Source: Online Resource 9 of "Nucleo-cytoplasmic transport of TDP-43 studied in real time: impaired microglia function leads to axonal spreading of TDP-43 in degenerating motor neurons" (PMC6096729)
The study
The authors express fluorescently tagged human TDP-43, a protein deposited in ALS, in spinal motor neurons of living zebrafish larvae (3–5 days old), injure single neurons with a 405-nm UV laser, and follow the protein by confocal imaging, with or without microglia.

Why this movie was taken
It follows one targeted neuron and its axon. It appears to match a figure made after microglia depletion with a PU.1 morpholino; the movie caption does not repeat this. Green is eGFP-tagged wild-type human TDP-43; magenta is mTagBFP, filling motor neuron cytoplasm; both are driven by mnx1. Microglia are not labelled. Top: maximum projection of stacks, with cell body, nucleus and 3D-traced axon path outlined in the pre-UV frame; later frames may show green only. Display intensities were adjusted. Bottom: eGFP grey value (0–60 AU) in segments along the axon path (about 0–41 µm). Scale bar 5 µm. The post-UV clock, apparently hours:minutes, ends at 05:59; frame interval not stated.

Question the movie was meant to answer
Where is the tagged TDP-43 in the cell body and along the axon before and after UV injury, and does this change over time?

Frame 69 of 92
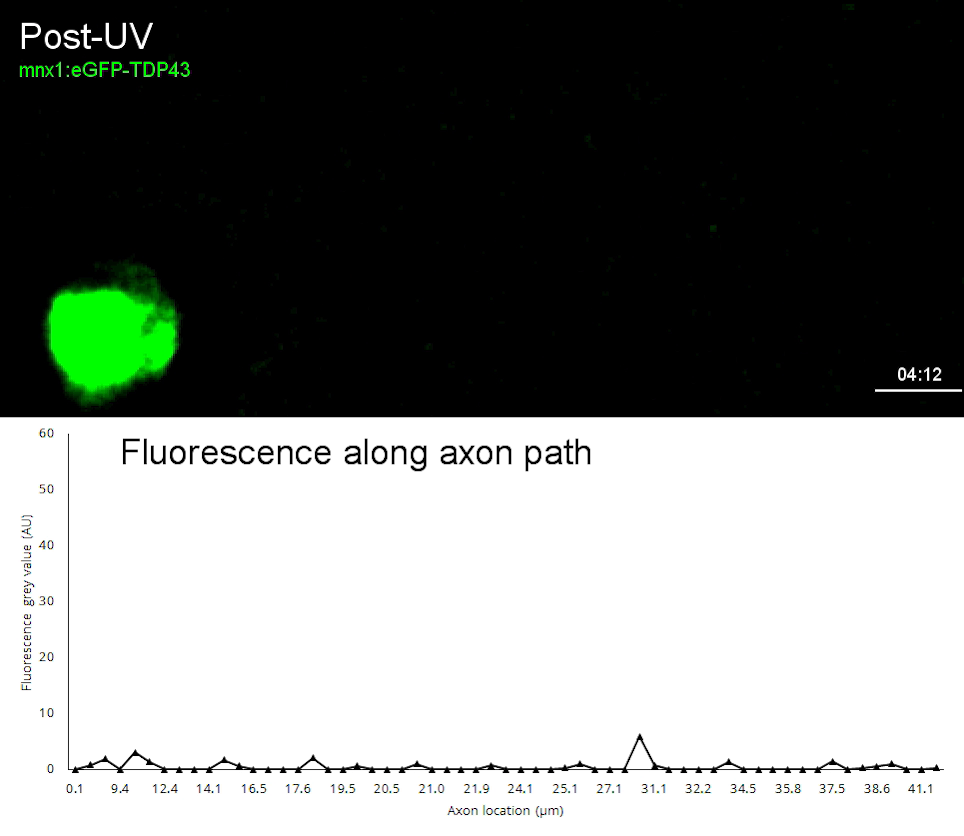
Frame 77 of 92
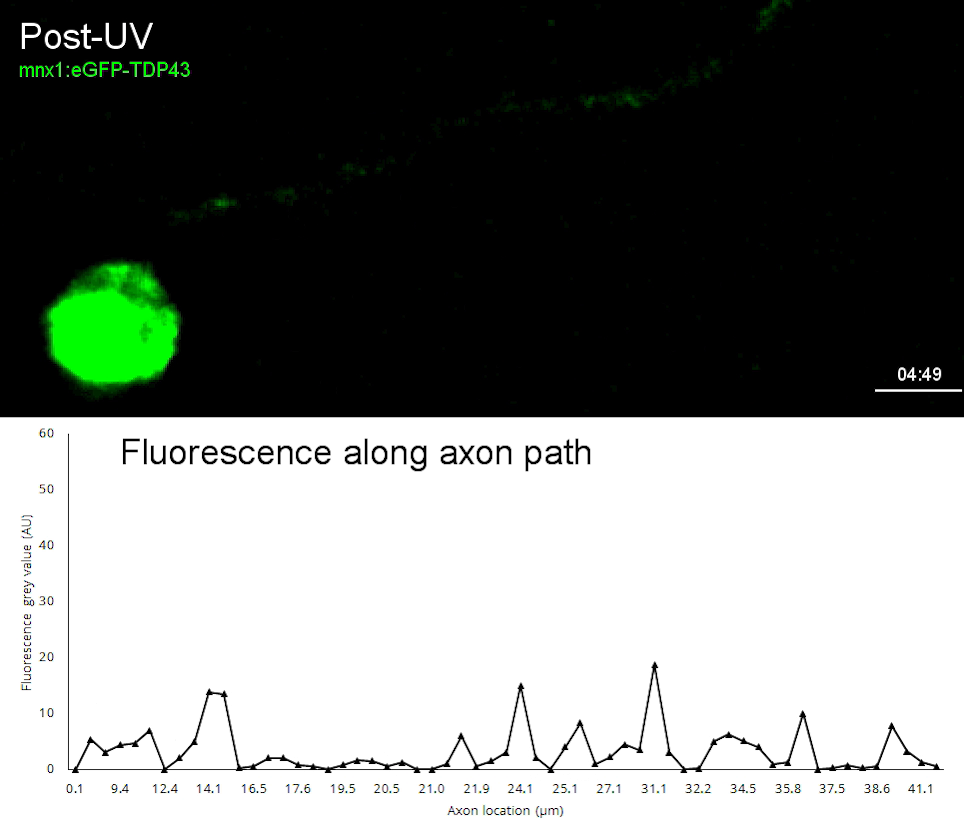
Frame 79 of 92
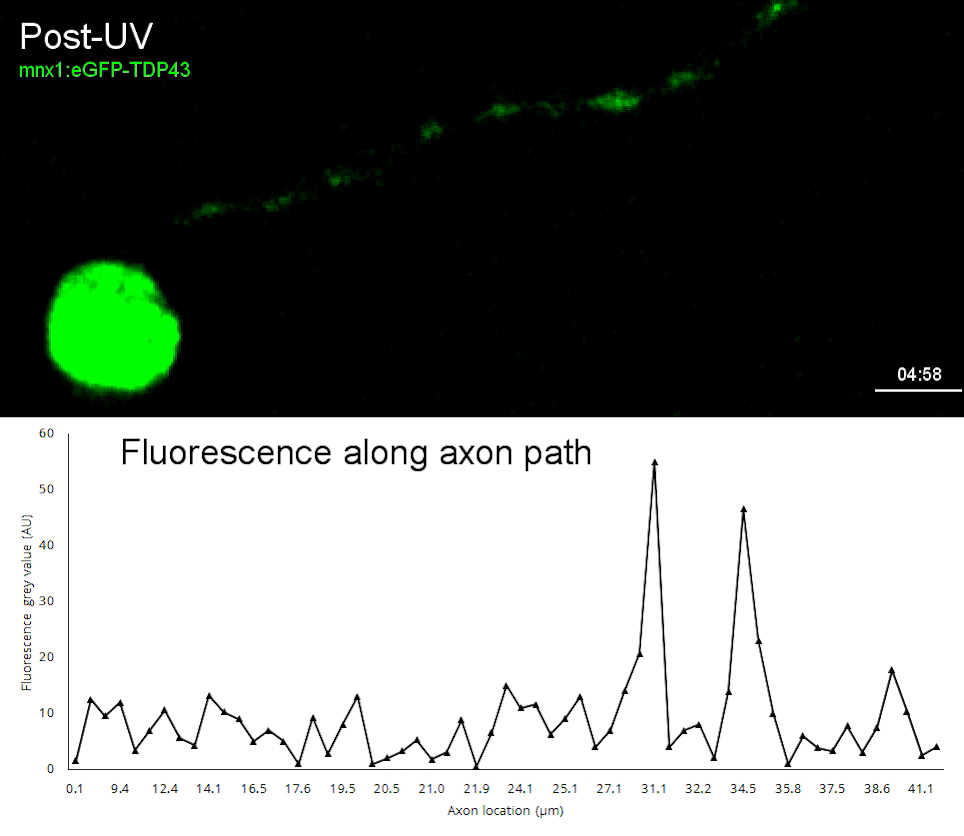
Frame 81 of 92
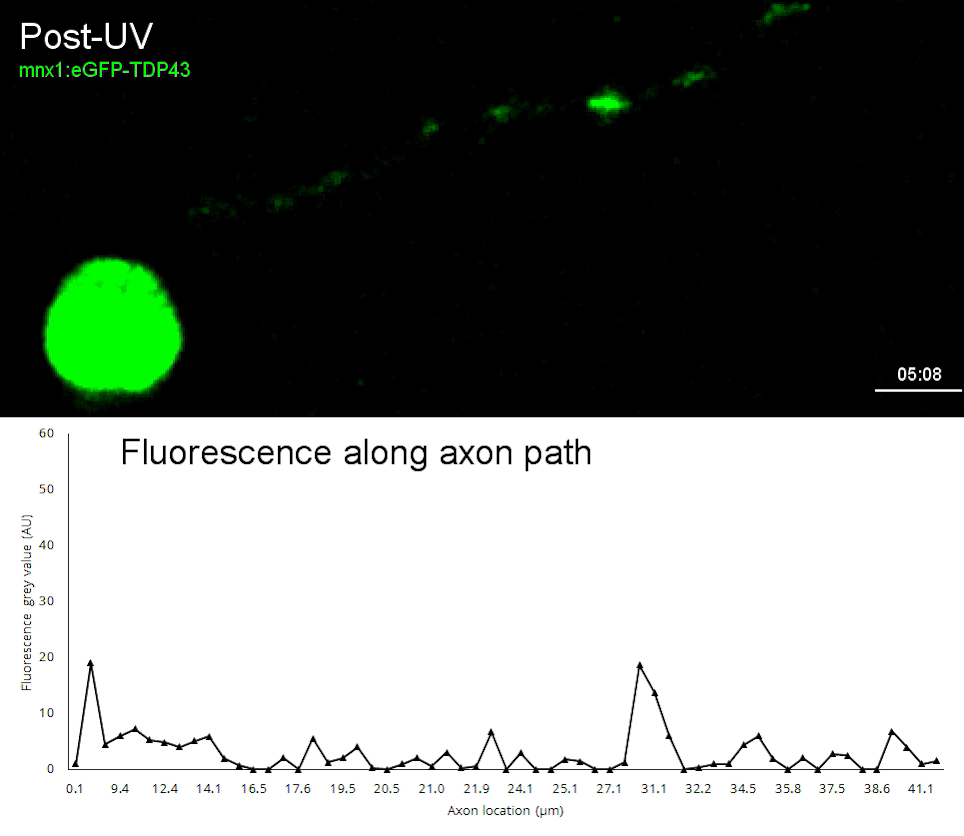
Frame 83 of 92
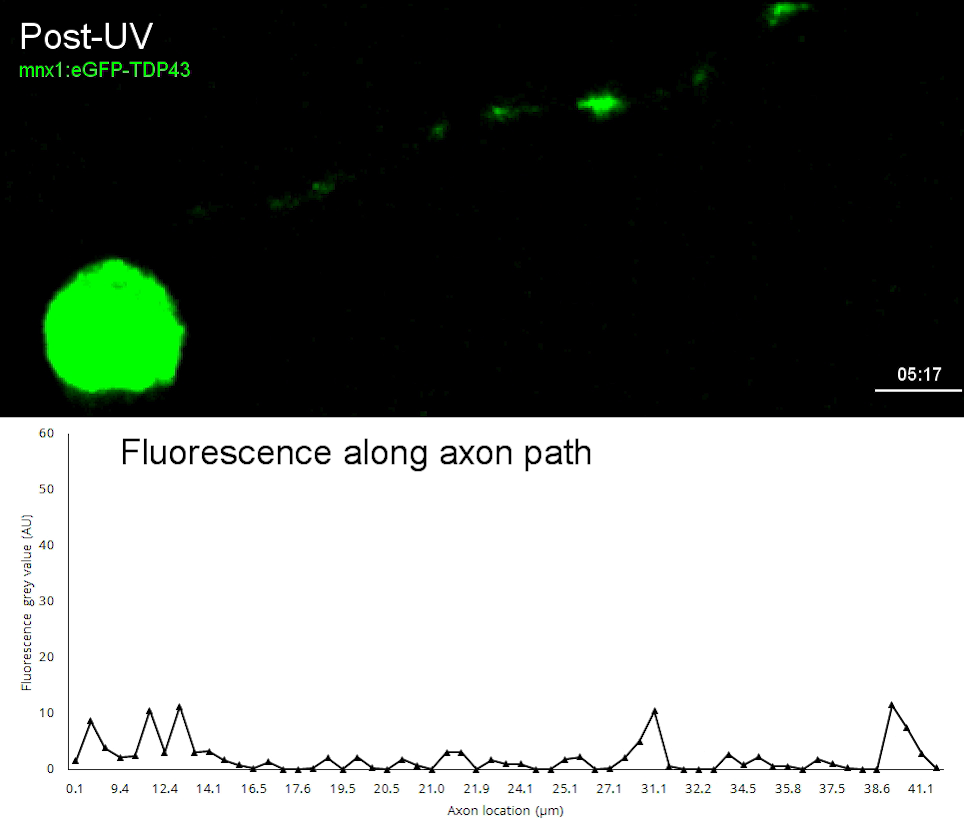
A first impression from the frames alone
After hours of nuclear retention, TDP-43 floods cytoplasm and axon together within about 10-25 minutes. Seen: for more than 4.5 h the nuclear mass stays filled and the cap over it stays dim. Between 04:30 and 04:58 the cap brightens almost to saturation, and the axon goes from barely visible to a line along most of its path. The background speckle does not rise in step, unlike at 02:20. Established: TDP-43 is kept nuclear by active import, and dying cells can lose import, energy supply or nuclear envelope integrity; caspases can cut TDP-43 near its nuclear localization signal. Inference: a threshold failure of the nuclear barrier or import releases one pool into both compartments. Alternatively, proteolysis frees a small eGFP-bearing fragment that spreads easily, so the axonal signal might not be full-length TDP-43. Either reading makes axonal entry a late event in cell death, not a gradual ALS-like export.

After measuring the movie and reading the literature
Dying neuron's nuclear TDP-43 spills out late
One injured zebrafish motor neuron keeps the ALS protein TDP-43 mainly in its nucleus for over four and a half hours, then within about 25 minutes, as it swells and dies, the protein spreads into the cell body and along the axon, as the source paper already reports.

No test of mechanism was possible: the material I read has no nuclear-envelope marker, import reporter, cleavage assay or eGFP-only neuron. What follows is firm on timing and weak on cause.

One motor neuron injured by UV laser, matching the paper's microglia-depleted example, holds its tagged TDP-43 mainly in the nucleus for more than four and a half hours. Then, as it swells, the protein appears in cytoplasm and axon together. Cap and axon both leave baseline at frame 76 (04:44) and reach half-maximum at frame 78, while the background never rises. The cap climbs to saturation by 05:08 and the axon from at most 0.44 to 12.8 by 05:03. The same measurement detects the gain-like step at 02:20, so the late event is not one. No slow front along the axon is resolvable.

The nucleus is saturated in the movie. In Figure 7b it is not: it dims as the cytoplasm gains and ends as a near-uniform sphere (by eye). The movie thus exaggerates how full the cytoplasm is at 04:58, and some cytoplasmic signal is present earlier.

The counts narrow the claim. Three of four other movies show nuclear signal reaching the cytoplasm, but only Online Resource 5 does so cleanly within about 25 minutes. Online Resource 4 is gradual. Online Resource 6 looks sudden, but neurites and axon pattern change in the same 30-second frame, so a focus or acquisition change may contribute; its axon was green beforehand and did not brighten. The authors saw axonal entry in two of ten neurons. A threshold that releases one pool into both compartments is therefore not a general rule. Figure 4 also keeps a bright nuclear core, so only part of the pool leaves.

The best reading is a terminal failure of nuclear retention, barrier or import, followed by diffusion. Passive, size-limited TDP-43 egress and envelope leakage in apoptosis are known. A cleaved fragment cannot be excluded.

The observation is the paper's own headline: text, Figure 7 and discussion state rapid redistribution with swelling, axonal entry near 5 h, and that it is late. Left over are an untested trigger and two cautions. The small axonal rise before the spike begins at the 02:20 step and fades in the projection. And the plotted mean falls to 1.1 while the projected axon stays bright until 05:31, for a reason I could not establish.

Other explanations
1. Gain, focus or display step at 04:44-04:58. For: such a step exists at 02:20, and a likely one in Online Resource 6. Against: flat background over f75-86, gradual rise over five frames, authors' plot and Fig. 7b agree. About 3%.
2. Import loss with an intact barrier, passive leak. For: TDP-43 localisation depends on active import; gradual loss in Online Resource 4. Against: bulky fusions leak slowly (shown for tdTomato; eGFP is smaller). The fast step in Online Resource 6 cannot be used against it because it is confounded. About 25%.
3. Proteolysis freeing an eGFP-bearing fragment. For: stress gives a cytoplasmic 35-kDa TDP-43 product within an hour in HeLa cells (PMC5433705, abstract only). Against: its title says truncation is not a prerequisite for relocalization. Untested here. About 15%.
4. Active anterograde transport. For: fast transport could cover 41 µm within a frame. Against: no cargo or front seen at this sampling; authors never saw active eGFP-TDP-43 transport. About 5%.
5. Axon filled because swelling reopens its neck, without new nuclear release. For: cytoplasmic TDP-43 is present earlier. Against: nucleus dims in the same period. About 7%.

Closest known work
PMC6096729 (source, opened): same neuron, same event, same lateness; it does not test the trigger. This is the nearest paper, and what is left as new is only the untested trigger and two measurement cautions. PMC5935693 (opened): active import and passive, size-dependent egress set TDP-43 localisation; cultured cells, no dying neuron or axon. PMC7184752 (opened): review of nuclear-envelope leakage and nuclear-protein release in apoptosis; not TDP-43, not neurons in vivo. PMC5433705 (abstract only): stress-induced TDP-43 cleavage in HeLa cells. PMC7035286 (abstract only): light-controlled TDP-43 mislocalisation in zebrafish motor neurons, not injury. PMC8617040 (abstract only): axonal TDP-43 condensates in ALS, not terminal.

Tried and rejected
Gain or focus step at the event: rejected. Spliced or frozen image frames at the event: rejected. Slow proximal-to-distal front: none resolvable. A 30-second flood in Online Resource 6 as support for sudden barrier rupture: my earlier use withdrawn, because side neurites and axon pattern jump in the same frame. General coupling of cytoplasm and axon: not supported (8 of 10 neurons). Axon sliding off the trace as cause of the falling plot: no clear trend, not established. Unsaturated nuclear loss in numbers: could not be measured; Fig. 7b judged by eye.

